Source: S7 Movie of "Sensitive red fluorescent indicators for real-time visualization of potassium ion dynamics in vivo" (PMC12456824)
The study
The authors engineer red fluorescent, genetically encoded potassium indicators (RGEPO1 and RGEPO2) and test them in solution, cultured cells, acute brain slices and living mice.

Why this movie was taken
It is part of the in vivo test of RGEPO1. Layer 2/3 neurons of the primary somatosensory cortex of an awake, head-fixed mouse are filmed through a cranial window after intraperitoneal kainic acid (20 mg/kg), a drug used to induce seizures. Neurons co-express two sensors from viruses (hSyn promoter) injected at birth. Left panel, green: GCaMP6f, inside the cells, brighter when calcium rises. Right panel, magenta: RGEPO1, displayed on the outer surface of the neuronal membrane, brighter when extracellular potassium rises. Both panels are the same single two-photon plane, 512 × 512 pixels, 0.994 µm per pixel, acquired at 3 Hz. The printed clock runs from 00:00:00 to 00:03:18 (read as h:min:s); playback is 7x. Time since injection is not stated. Scale bar 100 µm.

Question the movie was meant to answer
Do the calcium and extracellular potassium signals change during the recording, and if so when, where, and how do the two compare?

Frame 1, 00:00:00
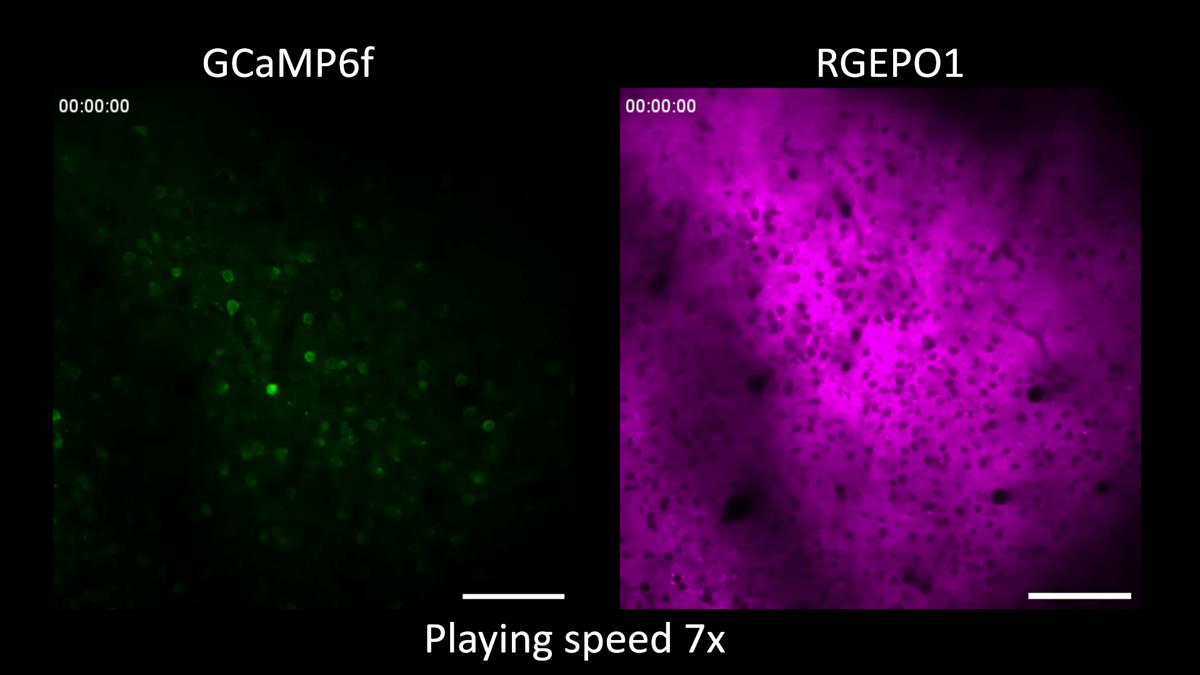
Layer 2/3 of this somatosensory cortex is a mesh of neuronal cell bodies, dendrites, axons, glia and capillaries sharing a very narrow extracellular space. When neurons fire, calcium enters through voltage-gated channels and potassium leaves as they repolarise. From other work, neuronal and glial Na⁺/K⁺-ATPase and astrocytic uptake normally hold extracellular potassium near 3 mM. Kainic acid opens kainate and AMPA receptors and can push recurrent excitatory circuits into synchronous firing, so the experiment asks whether potassium release then outruns clearance, and how that relates in time and space to neuronal calcium.

At this moment the network shows no sign of mass activation. GCaMP6f is dim in the neuropil, and only scattered somata stand out, many as rings because the sensor is largely kept out of the nucleus. One soma is bright throughout; it may be active, or a strong expresser with sensor in its nucleus, and a single frame cannot tell. RGEPO1 fills the neuropil, where most neuronal membrane lies, leaving cell bodies and blood vessels as dark gaps. Its patchy brightness probably reflects expression, vessel shadowing and optics rather than potassium differences, so this frame serves as the reference, though not necessarily a drug-free baseline, for later changes.

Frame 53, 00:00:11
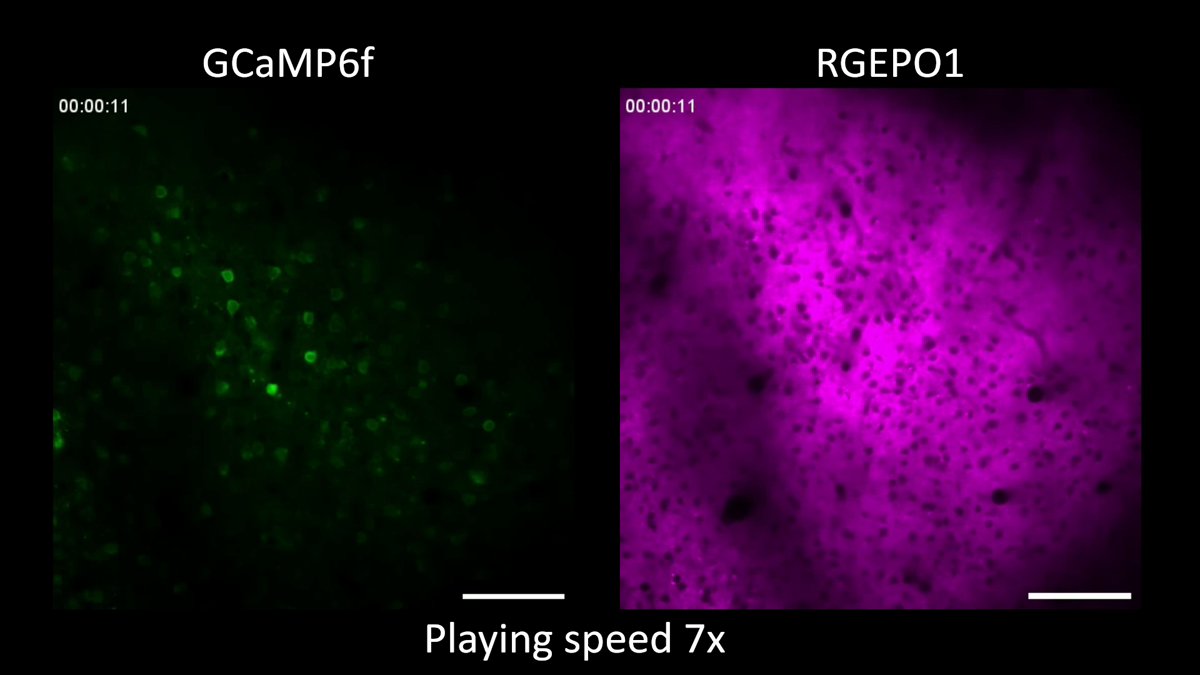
A small, dispersed group of neurons fires together at the end of an otherwise quiet interval. For about 10 s GCaMP6f stays nearly flat. Then, by 11 s, several somata separated by tens to hundreds of micrometres brighten, some of them barely visible before, while many neighbours stay dim. The rise takes no more than a second or two, which fits calcium entry during short spike bursts. Shared synaptic input, perhaps strengthened by kainate, could recruit such a sparse set, but ordinary activity in an awake cortex could too. A slight focus shift could add to it, though the soma shadows in RGEPO1 keep their pattern.

RGEPO1 shows no matching change. Potassium from so few cells is probably diluted and cleared before it alters the shared space detectably, or the rise is below the sensor's sensitivity.

The brightest soma holds steady throughout, making strong expression or sensor-filled nucleus likelier than a brief burst, although sustained high calcium remains possible.

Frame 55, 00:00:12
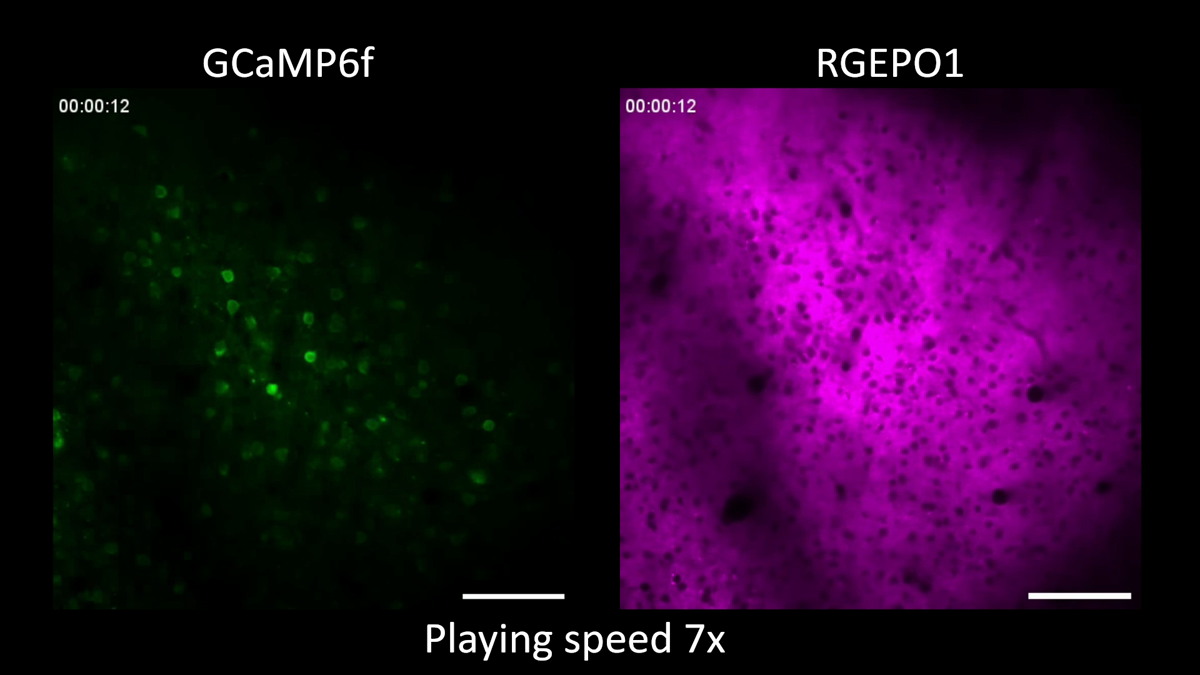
The sparse group of active neurons stays active for another second and gains a few members, but the network does not ignite. Most somata that lit up by 11 s remain bright in GCaMP6f. Several neurons farther along the same patch, dim a moment ago, become a little clearer, while most others hold level. In other work GCaMP6f signals from brief firing fall within a fraction of a second to about a second, so the persistence probably reflects some continued spiking, or slow calcium clearance after stronger bursts.

The neuropil between these cells also lifts slightly. This would suggest more dendrites and axons are carrying calcium, though out-of-focus cells could contribute.

RGEPO1 shows no visible change, so any potassium these neurons release is still being cleared or diluted below what the display reveals.

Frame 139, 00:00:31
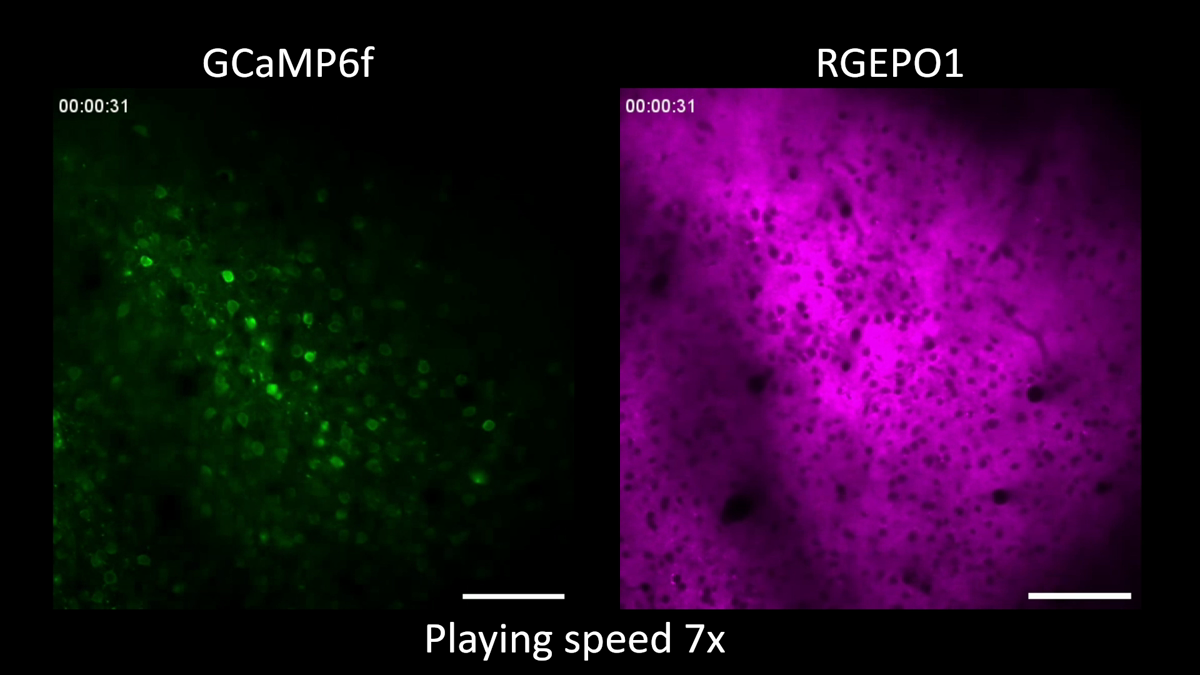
Neuronal activity spreads from a sparse set of cells to a wider part of the network, and it builds over roughly ten seconds rather than igniting. The first group does not simply persist: some members dim while others take over, including a cluster that brightens by 15 s, partly fades, then recovers. From about 22 s, more somata and small bright processes join along the central patch, and GCaMP6f rises in the neuropil between them until vessels show as dark shadows. This lift is now well beyond flicker, so dendrites and axons are probably carrying more calcium, as expected if kainate-driven depolarisation and recurrent excitation are recruiting neurons. The rise is graded and patchy, with no advancing front, so it could be pre-seizure build-up or a heightened awake state.

RGEPO1 stays visibly unchanged, and its steady soma shadows argue against a large focus shift. Calcium is therefore climbing first, while clearance probably still holds any potassium rise below what this display shows.

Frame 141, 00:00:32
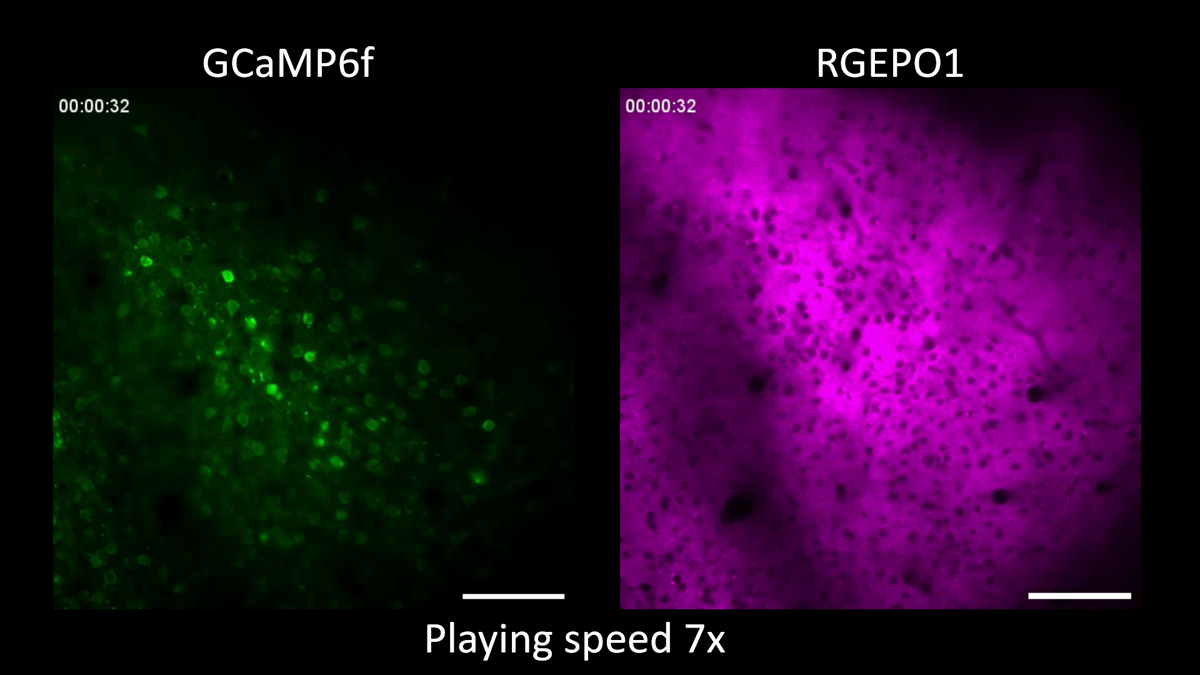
The network takes a further step up, small but shared by cell bodies and neuropil together. Over about a second GCaMP6f rises by roughly a tenth in both, most in the middle of the central patch and on its flank toward the larger vessels. A number of somata brighten clearly and none dims, so this is recruitment rather than flicker. The haze between cells looks brighter and more diffuse, as expected if a shared volley of excitation reaches many dendrites and axons at once; out-of-focus cells above and below the plane probably add to it. The rise has no advancing front, so synaptic drive arriving across the patch is likelier than spread from one point.

RGEPO1 shows no visible change across the neuropil, and its soma shadows stay in place. Activity is raised again, but pumps and astrocytes are probably still keeping pace with the potassium it releases, at least within what this display can reveal.

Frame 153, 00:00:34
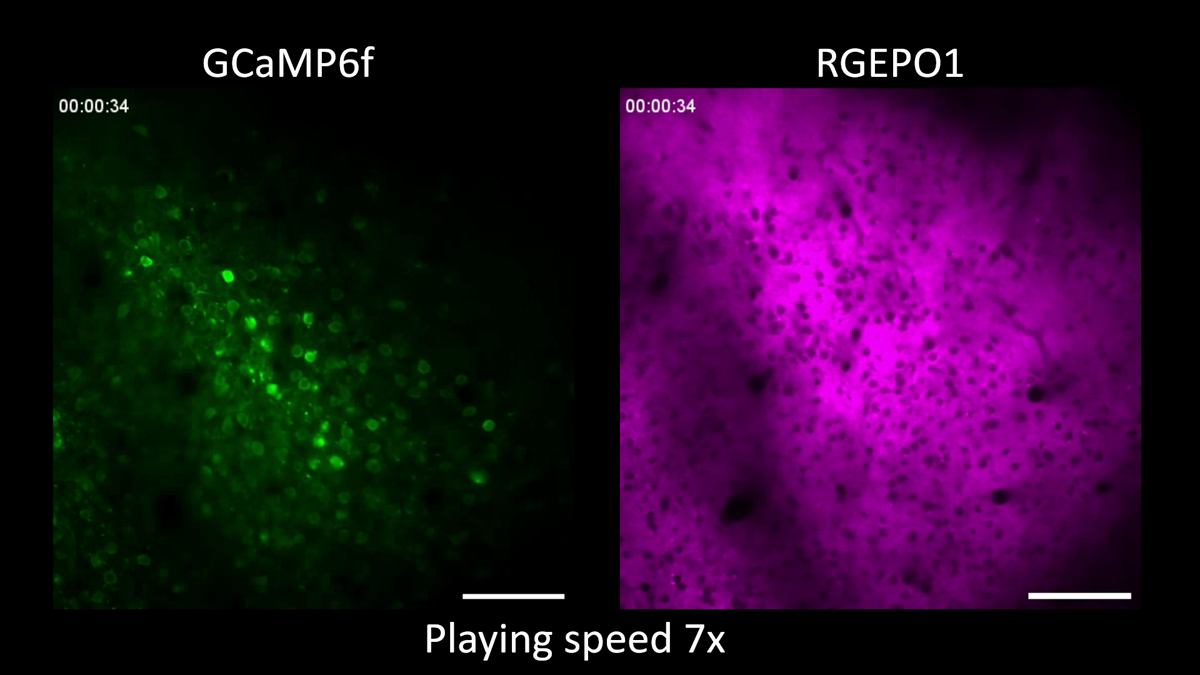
The network steps up again: after about a second of holding steady, calcium rises in the neuropil of the central patch in the last half second or so. The GCaMP6f haze between cell bodies brightens over a couple of hundred micrometres at once, with no visible front. This fits many dendrites and axons receiving or carrying a shared burst of excitation. Out-of-focus cells above and below the plane probably add to it.

The somata respond less uniformly. Roughly one in six brightens clearly, many of them at the far end of the patch, and some faint rings beside the active cells sharpen, while the brightest soma and many others hardly change. Recruitment is therefore still partial. This step resembles the one at 32 s, but it is too recent to tell a seizure onset from another passing surge.

RGEPO1 stays visibly unchanged over the same patch, so any potassium released by this burst has not yet built up to a level the display reveals.

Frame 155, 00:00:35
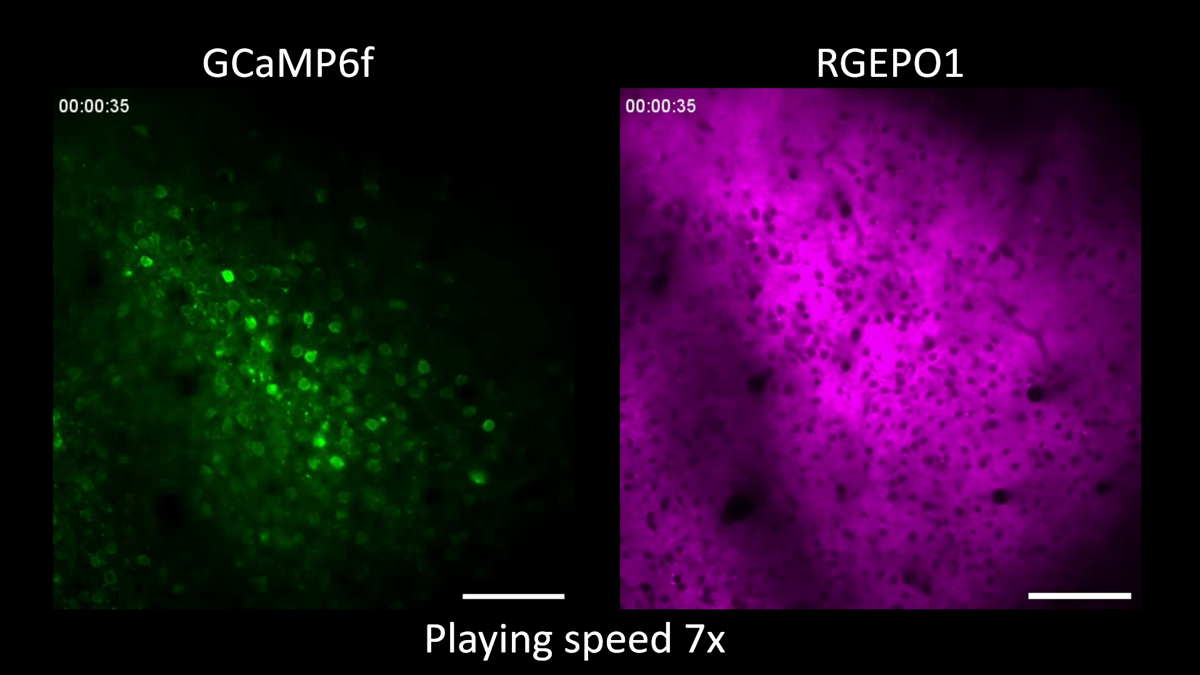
The network keeps climbing, with cell bodies and neuropil rising together by nearly a tenth in under a second. The GCaMP6f haze brightens most at the far end of the patch and much less on the side toward the larger vessels. Dendrites and axons there are probably carrying more calcium, as shared synaptic input would produce, with out-of-focus cells contributing.

Recruitment of somata now goes with it: about one in seven brightens clearly and none dims clearly, though the brightest cells barely change. The burst that began at 34 s is therefore still growing, which suggests continuing input rather than one brief volley, although one second cannot settle whether this leads to a seizure.

RGEPO1 shows no visible change, so calcium still leads, with no detectable potassium build-up.

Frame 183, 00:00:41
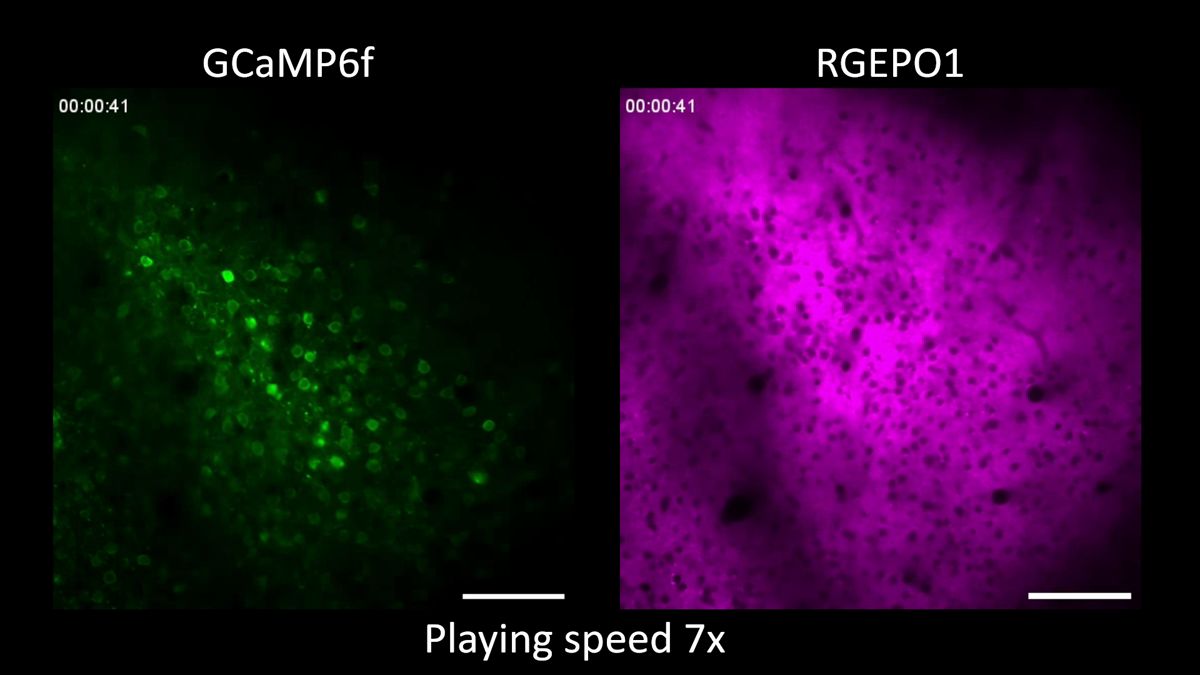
The network's surge subsides without becoming a seizure. Calcium climbs slightly further until about 37 s, then GCaMP6f falls gradually over the next few seconds. The signal falls most at the far end of the patch, where it had last grown, and roughly a third of the somata dim with it, including one of the brightest in that cluster. Shared excitatory drive has probably weakened, through inhibition, synaptic depression or slow afterhyperpolarising potassium currents, while pumps and exchangers clear calcium. The slow decline suggests input tapering off rather than stopping abruptly. At 34 and 35 s the outcome was open; this now looks like a passing surge.

The retreat is uneven: many core somata stay bright, and a few rings at the opposite end become slightly clearer, so a partly active ensemble remains.

RGEPO1 shows no visible change during the surge or its decay, so this activity came and went without a displayed potassium build-up.

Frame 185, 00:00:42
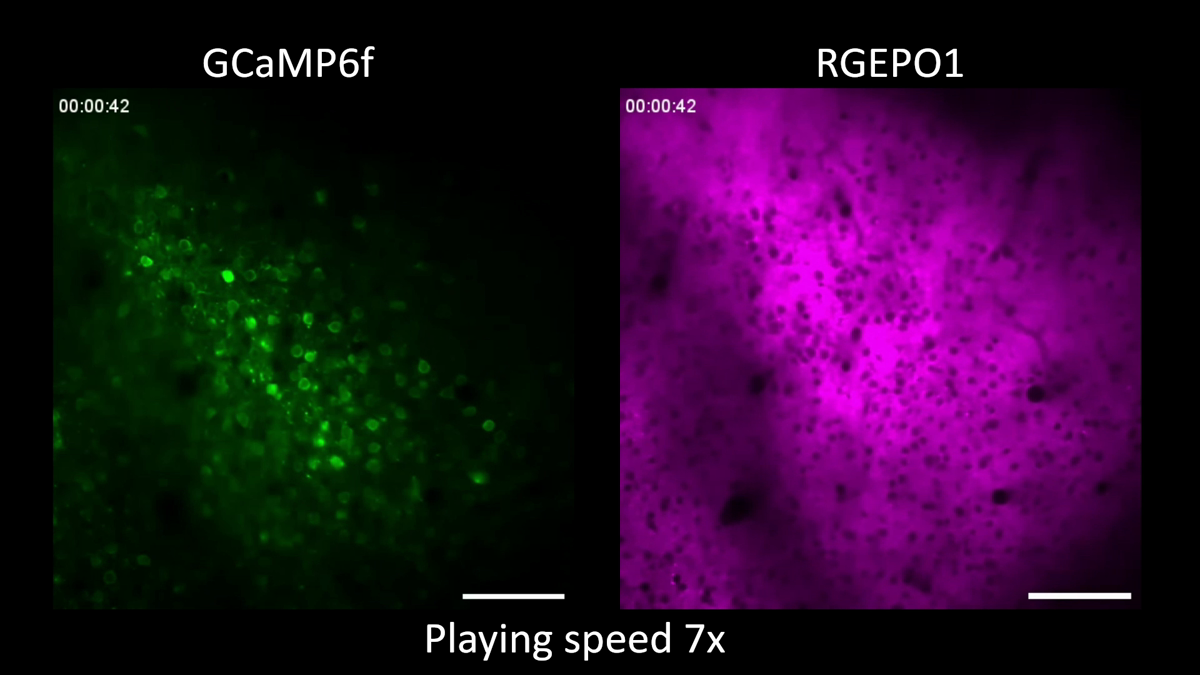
The network's calcium stops falling and may be turning up again, but the apparent jump within this second is not a reliable measure of it. GCaMP6f haze lifts over the whole patch in a single step, fine rings blur into it, and soma shadows in RGEPO1 soften in the same frame. A change that abrupt, losing detail in both sensors at once, is more likely image compression than a volley of excitation. The brightest core somata barely change, which fits that reading.

A small rise in cell bodies and neuropil does begin just before the step, so excitation onto the patch may be recovering only seconds after it tapered off. If so, synaptic depression or inhibition that ended the first surge is wearing off quickly, perhaps favoured by kainate, although an awake cortex can also fluctuate this way. Only a rise sustained over several seconds would confirm a second surge.

RGEPO1 brightness shows no rise, so there is still no displayed potassium build-up.

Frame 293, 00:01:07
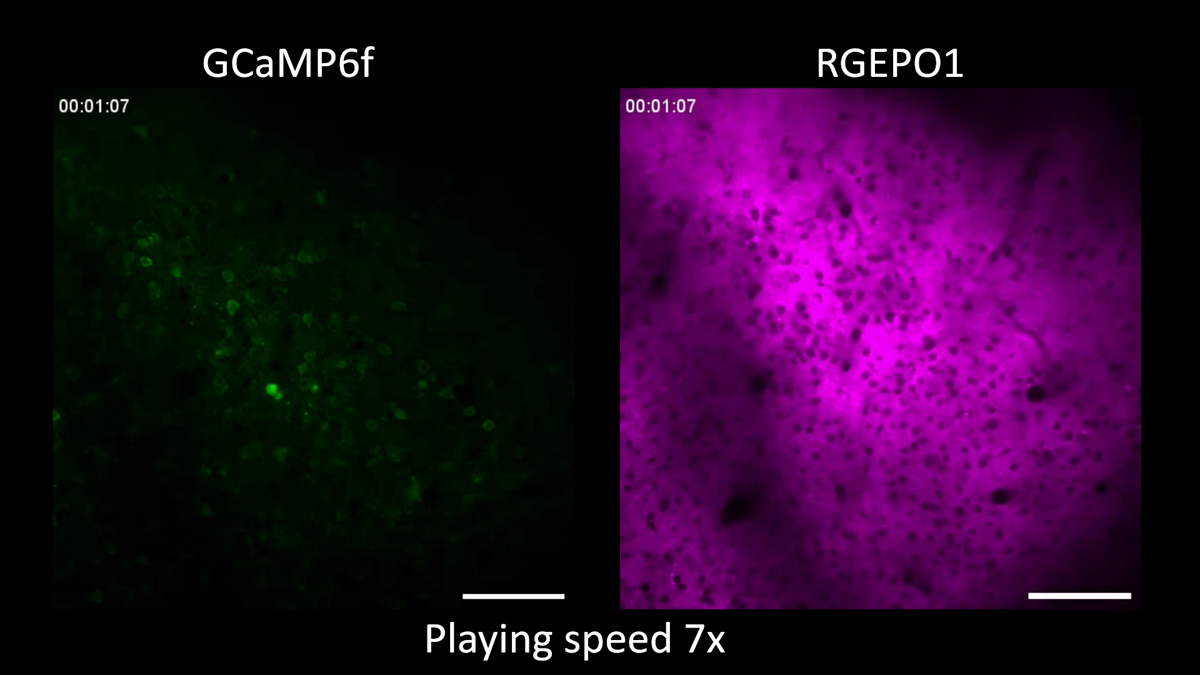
The network does surge a second time, then fades into widespread quiet. GCaMP6f climbs smoothly until about 46 s, with roughly a third of the somata brightening, then falls over roughly 20 s in neuropil and somata together, ending with mostly faint rings. GCaMP6f itself decays within about a second, so the slow fall probably reflects firing and synaptic drive being gradually withdrawn through inhibition, synaptic depression or a change in brain state. Focus drift is unlikely, because the soma shadows in RGEPO1 stay in place.

The neurons differ in how far they fall. The soma that had become brightest by 42 s drops to a dim ring, so its brightness was activity. The solidly bright soma seen since the first frame changes only modestly and becomes the brightest again as its neighbours fall silent, which favours strong expression with sensor in its nucleus, although steadily high calcium remains possible.

RGEPO1 shows no clear change through the peak or the decline, so even this larger calcium surge passes without a displayed potassium build-up.

